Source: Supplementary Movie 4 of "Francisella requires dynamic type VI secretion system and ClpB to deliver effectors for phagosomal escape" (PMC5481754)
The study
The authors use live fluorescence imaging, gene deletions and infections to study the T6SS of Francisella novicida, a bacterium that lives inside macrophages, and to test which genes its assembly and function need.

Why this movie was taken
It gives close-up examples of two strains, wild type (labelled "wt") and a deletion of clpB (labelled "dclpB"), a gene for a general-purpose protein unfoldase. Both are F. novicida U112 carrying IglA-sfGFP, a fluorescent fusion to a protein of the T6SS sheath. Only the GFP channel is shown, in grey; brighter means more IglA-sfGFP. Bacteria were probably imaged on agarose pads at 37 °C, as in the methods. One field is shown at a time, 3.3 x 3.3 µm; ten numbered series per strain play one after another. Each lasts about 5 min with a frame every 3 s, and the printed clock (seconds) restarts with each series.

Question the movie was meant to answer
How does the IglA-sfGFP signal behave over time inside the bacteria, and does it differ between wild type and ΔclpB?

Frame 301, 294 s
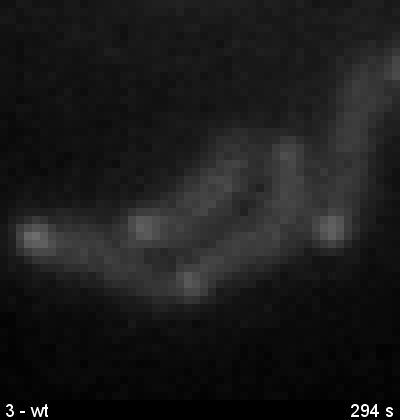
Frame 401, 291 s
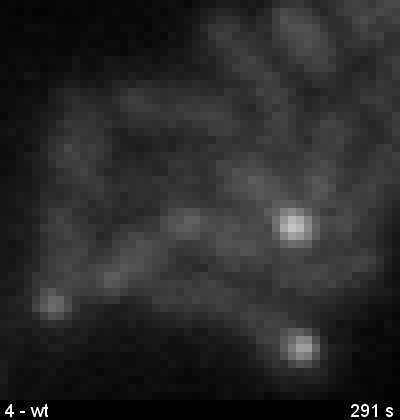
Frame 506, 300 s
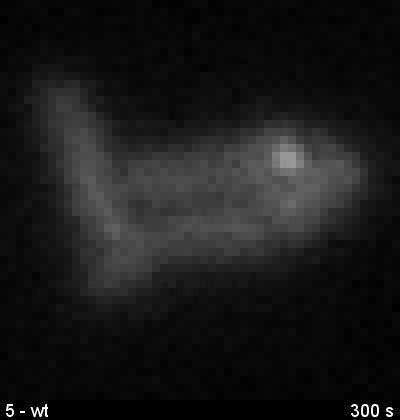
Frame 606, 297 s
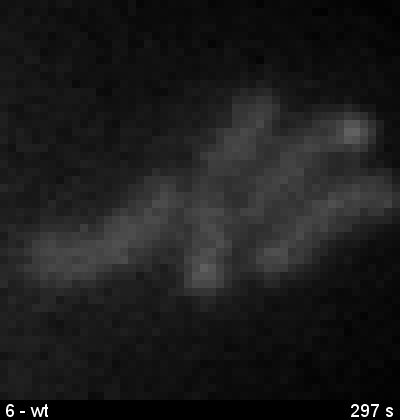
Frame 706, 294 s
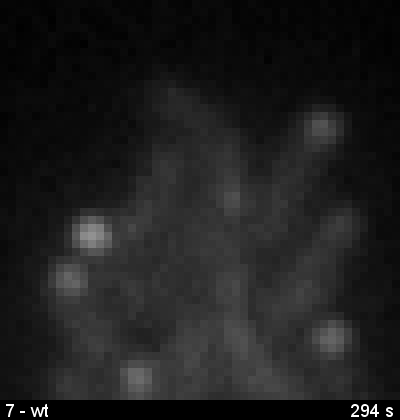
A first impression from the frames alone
The contracted sheath jumps away from its assembly site, and its fading remnant later returns to that site. Seen: in series 5 the contracted body at 168 s lies well inward of where the focus began, against the upper edge of the cell. By 300 s the shrunken focus sits about 0.35 µm away, back at the starting site. In series 10 the bright body at 201 s is offset from the starting pole, and the weak focus at 297 s is almost exactly where the early focus stood. Series 3 and 9 show the outward step. Established: a productive T6SS shot is expected to contract toward an anchored baseplate. Inference: the sheath may let go of its anchor on firing, or contract toward a held distal end, and stay loosely tethered, perhaps by tube or baseplate. Alternatively, the returning focus is a new assembly at a reusable site while the old body dissolves elsewhere. Drift alone would not favour the same spot twice.

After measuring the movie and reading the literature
Some Francisella sheaths contract away from their start
In 5 of 15 measurable wild-type firing events in this movie (author-chosen fields), the sheath shortened toward its growing tip instead of its starting pole, and in 2 of those 5 the shrinking remnant then glided back to the start; tip-directed contraction is known in one type of E. coli, but I did not find it described for Francisella.

A type VI sheath grows from an anchored base and then snaps to about half length, normally toward that base. The first reader saw two wild-type cells in which the shortened sheath lay far from its start and its remnant was later back there. Both are real.

Fitting each sheath as a blurred line follows its two ends separately. In series 5 and 10 the starting end holds within about 25 nm during growth, then jumps about 250 nm inward within one 12 s step, while the tip moves 40 nm or less. Field drift is at most 17 nm per axis. The body then moves over 90-100 s to about 100 nm from the start. A model in which one fixed spot fades as another brightens fits the middle frames four to eight times worse, so the 'new assembly' alternative fails for these two.

Across wild type, 10 of 15 orientable events go toward the start and 5 of 15 toward the tip. Every event keeps its class under nine combinations of blur and fit window. The authors chose these fields, so one third is not a population rate: in Movie 1's large fields the strict count is 6 of 89 in strains with ClpB, 1 of 6 in wild type. One of the six looks doubtful, and the groups are less cleanly separated there.

The return is the weaker half. It is full in 2 of 5 tip-directed events, partial in 1 and absent in 2; none of the 4 long tip-directed tracks counted in Movie 1 returned fully. Start-directed bodies also wander and finish near the pole. As nearly all assemblies begin in the polar region, returning to a site and settling at a pole look the same. I looked for a link to ClpB dismantling and did not find one: movement toward the start was 22 of 71 with ClpB against 1 of 5 without (p=1.0). What holds the tip, what releases the base, and whether these shots deliver effectors are untested; they need a base marker.

The source paper describes contraction but, in the passages read, not its direction. Its four kymograms show toward-start events, one with an unremarked later step of the body; Figs 4-6 and Supplementary Fig 4 do not report direction. Tip-directed contraction is established in enteroaggregative E. coli at 17% and reported absent in V. cholerae. What is left as new is its occurrence in Francisella and a sparse, unexplained return.

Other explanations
1. Residual tether (tube or baseplate) guides the body back: about 25%. For: smooth return in series 5 and 10. Against: no return in series 3 and 9. Untestable without a base marker.
2. New assembly at a reusable site while the old body dissolves: under 5% for series 5 and 10 (cross-fade error 4-8x higher in the middle frames); not tested for other events.
3. Shrinkage of a stationary body from its distal end: under 10% as the whole story (end position misses by 100-150 nm); probably contributes.
4. Stage drift: excluded (at most 17 nm). Movement, tilt or rotation of the firing cell alone: not fully excluded, about 5-10%; there is no phase channel in this movie.
5. Sheath breaks and the near half is lost, as in EAEC splitting: unlikely in series 5 and 10, since the body brightens (104 to 154; 112 to 165) and no near-side spot remains; a break within the 12 s gap cannot be excluded for the others.

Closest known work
Nearest: PMC6450956 (opened), EAEC: of 593 contractions 66.4% go to the start, 17% wholly to the distal end, 16.6% split; absent in V. cholerae; needs distal anchoring by TssA1/TagA. Same: start end moves in, body at the tip. Left as new: the same direction in Francisella, and a slow return in 2 of 5, which I did not see in the parts read. PMC7896307 (opened by keyword): distal anchors and floating sheaths without TagA; no Francisella imaging in the hits. PMC5924787 (opened by keyword), Francisella T6SS review: no contraction direction in the hits. PMC7545191, PMC6745524, PMC5511345: abstracts only, TssA/TagA and distal-end assembly.

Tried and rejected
Cross-fade between fixed spots and stage drift: rejected. Stationary shrinkage: insufficient. ClpB dependence of the return: looked for, not supported. Loose first detector in Movie 1 gave many false events and was not counted. dclpB fits c2, c3top, c5mid, c7, c8 had unclear starts or crowded neighbours. Wild-type 1B and 4top lack pre-firing frames and 4tr fitted poorly. A background job did not persist and the Movie 1 scan was rerun. One script failed on a syntax error and was rerun.

